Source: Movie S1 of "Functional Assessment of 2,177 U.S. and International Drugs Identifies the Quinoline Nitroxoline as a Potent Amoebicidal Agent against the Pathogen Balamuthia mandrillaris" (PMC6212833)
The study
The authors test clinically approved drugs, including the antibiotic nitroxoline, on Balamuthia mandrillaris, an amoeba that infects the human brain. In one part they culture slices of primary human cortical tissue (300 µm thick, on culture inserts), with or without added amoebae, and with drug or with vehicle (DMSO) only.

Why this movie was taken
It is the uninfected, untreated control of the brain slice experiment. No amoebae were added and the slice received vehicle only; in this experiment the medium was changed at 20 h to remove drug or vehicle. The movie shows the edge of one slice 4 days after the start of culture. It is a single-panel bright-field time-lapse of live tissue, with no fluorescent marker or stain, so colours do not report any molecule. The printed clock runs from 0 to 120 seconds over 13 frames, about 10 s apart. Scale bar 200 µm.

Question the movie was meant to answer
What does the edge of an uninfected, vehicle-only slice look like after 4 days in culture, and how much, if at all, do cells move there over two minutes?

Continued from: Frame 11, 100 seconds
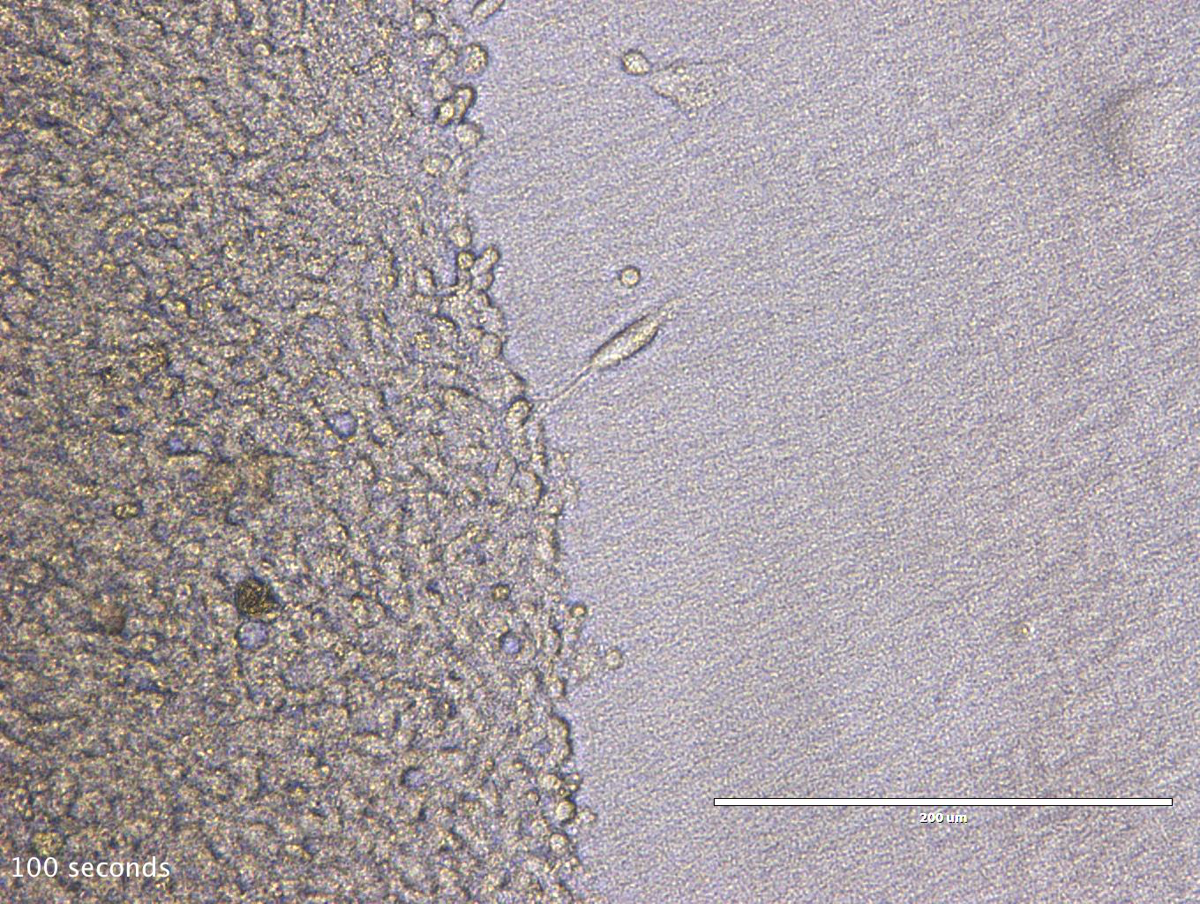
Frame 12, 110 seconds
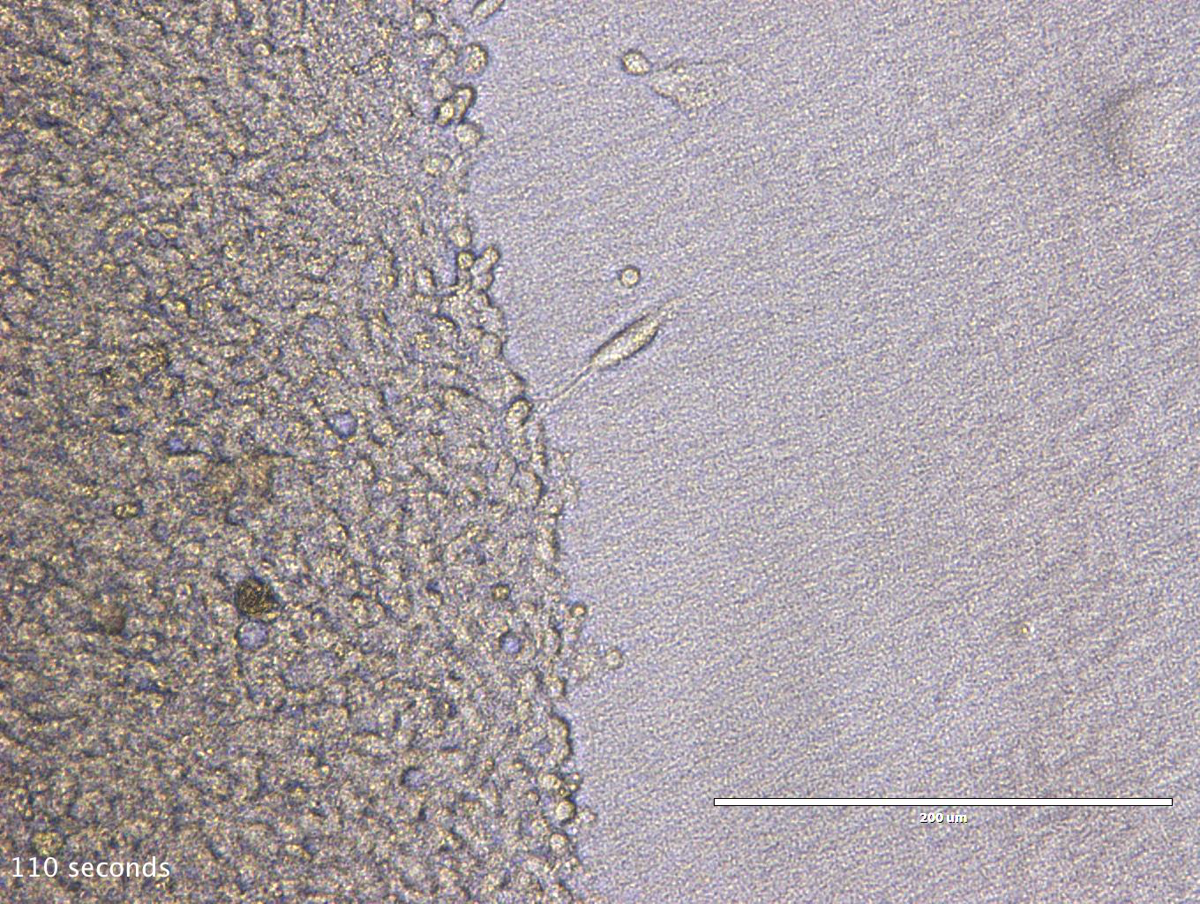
The cells in and around the slice hold their positions over this interval, and the few small movements seen so far go no further in any obvious way. The small granular clumps clinging to the lower part of the border, one with a round cell beside it, neither break away nor get drawn into the tissue. They are probably remnants of damaged cells or loosely held living ones, stuck to the slice or the surface beneath. No neighbour visibly engulfs them, but phagocytosis by microglia in other preparations often takes many minutes, so slow clearance could still be under way.

Only a few cells lie beyond the border after four days. If they did crawl out, few have done so along this stretch, which suggests that most cells remain held in the tissue or are not migratory. One field cannot show whether the rest of the slice edge is the same, and so brief a view cannot establish how many of its cells are alive.

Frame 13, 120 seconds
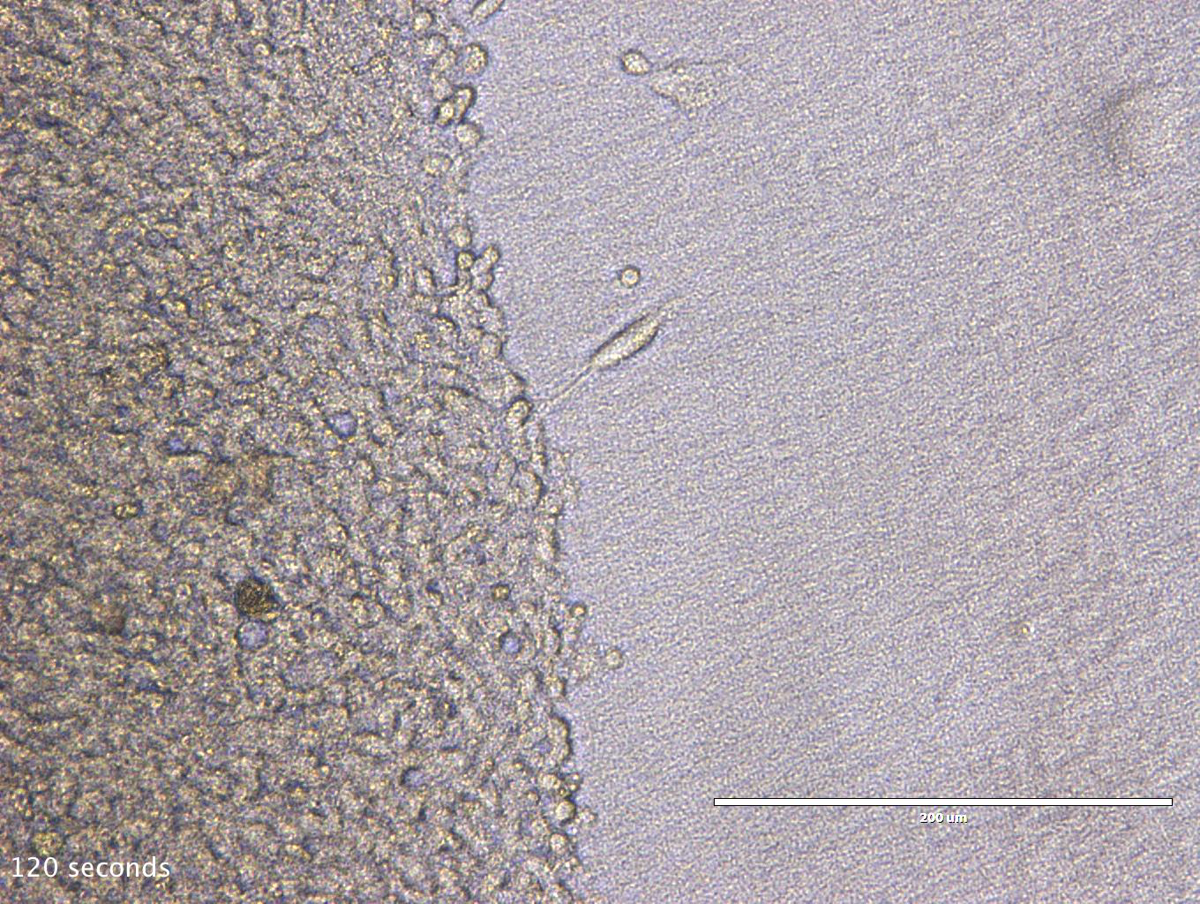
The slice ends the two minutes with its architecture unchanged: no cell visibly crawls, divides, bursts or detaches. This answers the question for this stretch of edge. After four days without amoebae or drug, the tissue is a dense sheet with a continuous border, a fringe of rounded cells and a few attached outliers. Motion is confined to small things: one border cell that shifted by under a micrometre and stayed there, a thin protrusion and refractile spot that moved several micrometres off one rounded outlier, slight drawing-in of the flat cell's corner, and granules rearranging inside the dark body. At least the protrusion suggests that some outlying cells are alive, without proving it.

In the untreated, infected slice filmed the same way, trophozoites change shape throughout; those that could be followed shifted by about 4 µm on average over two minutes, the fastest by nearly 20 µm, and no tissue edge is discernible. Such movement or a broken-up border would therefore be hard to blame on culture, or on DMSO up to the 20-hour change. A stationary or rounded amoeba could still pass for one of these rounded cells. Intact architecture makes wholesale tissue breakdown unlikely, but does not show that neurons survive or still signal; that would need viability or functional tests.

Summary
The slice is human cortex kept alive on an insert, where medium and oxygen must reach neurons, glia and probably vessel cells by diffusion. Cutting kills cells at the face; in other slice cultures, survivors then clear debris and some migrate outward. Without amoebae, the movie shows four-day-old tissue as culture alone leaves it.

At 0 seconds the tissue is a dense sheet with a continuous border, fringed by rounded cells that may be loosened, dying or healthy. A bipolar spindle cell and a flat, spread cell lie beyond it, attached and probably migrated from the slice. From 20 seconds a rounded cell beside the flat cell puts out a thin protrusion toward the tissue, which fades by 80 seconds while a refractile spot moves on, to about 5 µm out by 100 seconds. Between 50 and 60 seconds one border cell shifts by about half a micrometre and stays there. The spindle cell stays within about 0.1 µm. Granules rearrange inside the dark body while its outline holds. At 120 seconds the border and outliers keep their places. Adhesion and interwoven processes probably hold the tissue together; slower remodelling could continue unseen.

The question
The edge is dense and continuous, with rounded cells along it and few cells outside. No cell crawls in two minutes. The distinct cell bodies checked hold within about 0.2 µm, except one border cell that shifts by under a micrometre; the largest movement is several micrometres, by one protrusion and its spot. The 0 and 120 second frames show the intact edge best; those from 20 to 80 seconds show the small movements. In the infected, untreated movie, by contrast, amoebae reshape throughout and no tissue edge remains.

The movie answers clearly for this stretch of edge and this timescale. It does not cover slow migration, fine processes inside the tissue, other edges or slices, or viability. It gives no change from day 0 to day 4, and cannot by itself show what amoebae or drug would do.

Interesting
1. The rounded cell beside the flat cell extends a thin protrusion, and a refractile spot moves away from it at roughly 3 µm per minute. I am fairly confident that the change is real, unsure whether the spot is the edge of a filopodium or lamella or a carried particle. Membrane and actin dyes at higher magnification, with and without an actin inhibitor, would tell.

2. A dark granular body touches a clear, round profile throughout. Its granules rearrange more than the tissue around it and a speck wobbles inside the clear profile, so both probably have fluid interiors. It could be a debris-filled phagocyte beside a vacuole or swollen cell, or a dead cell with granules in Brownian motion; confidence is low. IBA1, cleaved caspase-3 and a membrane-impermeant DNA dye would separate these.

3. One cell in a small cluster on the border steps abruptly between 50 and 60 seconds and does not return. I am confident in the step because its surroundings barely move, unsure of the cause: a released adhesion, a contraction or passive settling. Faster imaging with a myosin inhibitor and a viability dye would help.

4. The spindle cell's long process points back to the tissue. It may be a glial precursor or vessel-derived cell that migrated out. I am fairly sure it is attached and polarised, unsure of its identity. Imaging for 12–24 hours, then staining for OLIG2, GFAP and PDGFRβ, would test this.

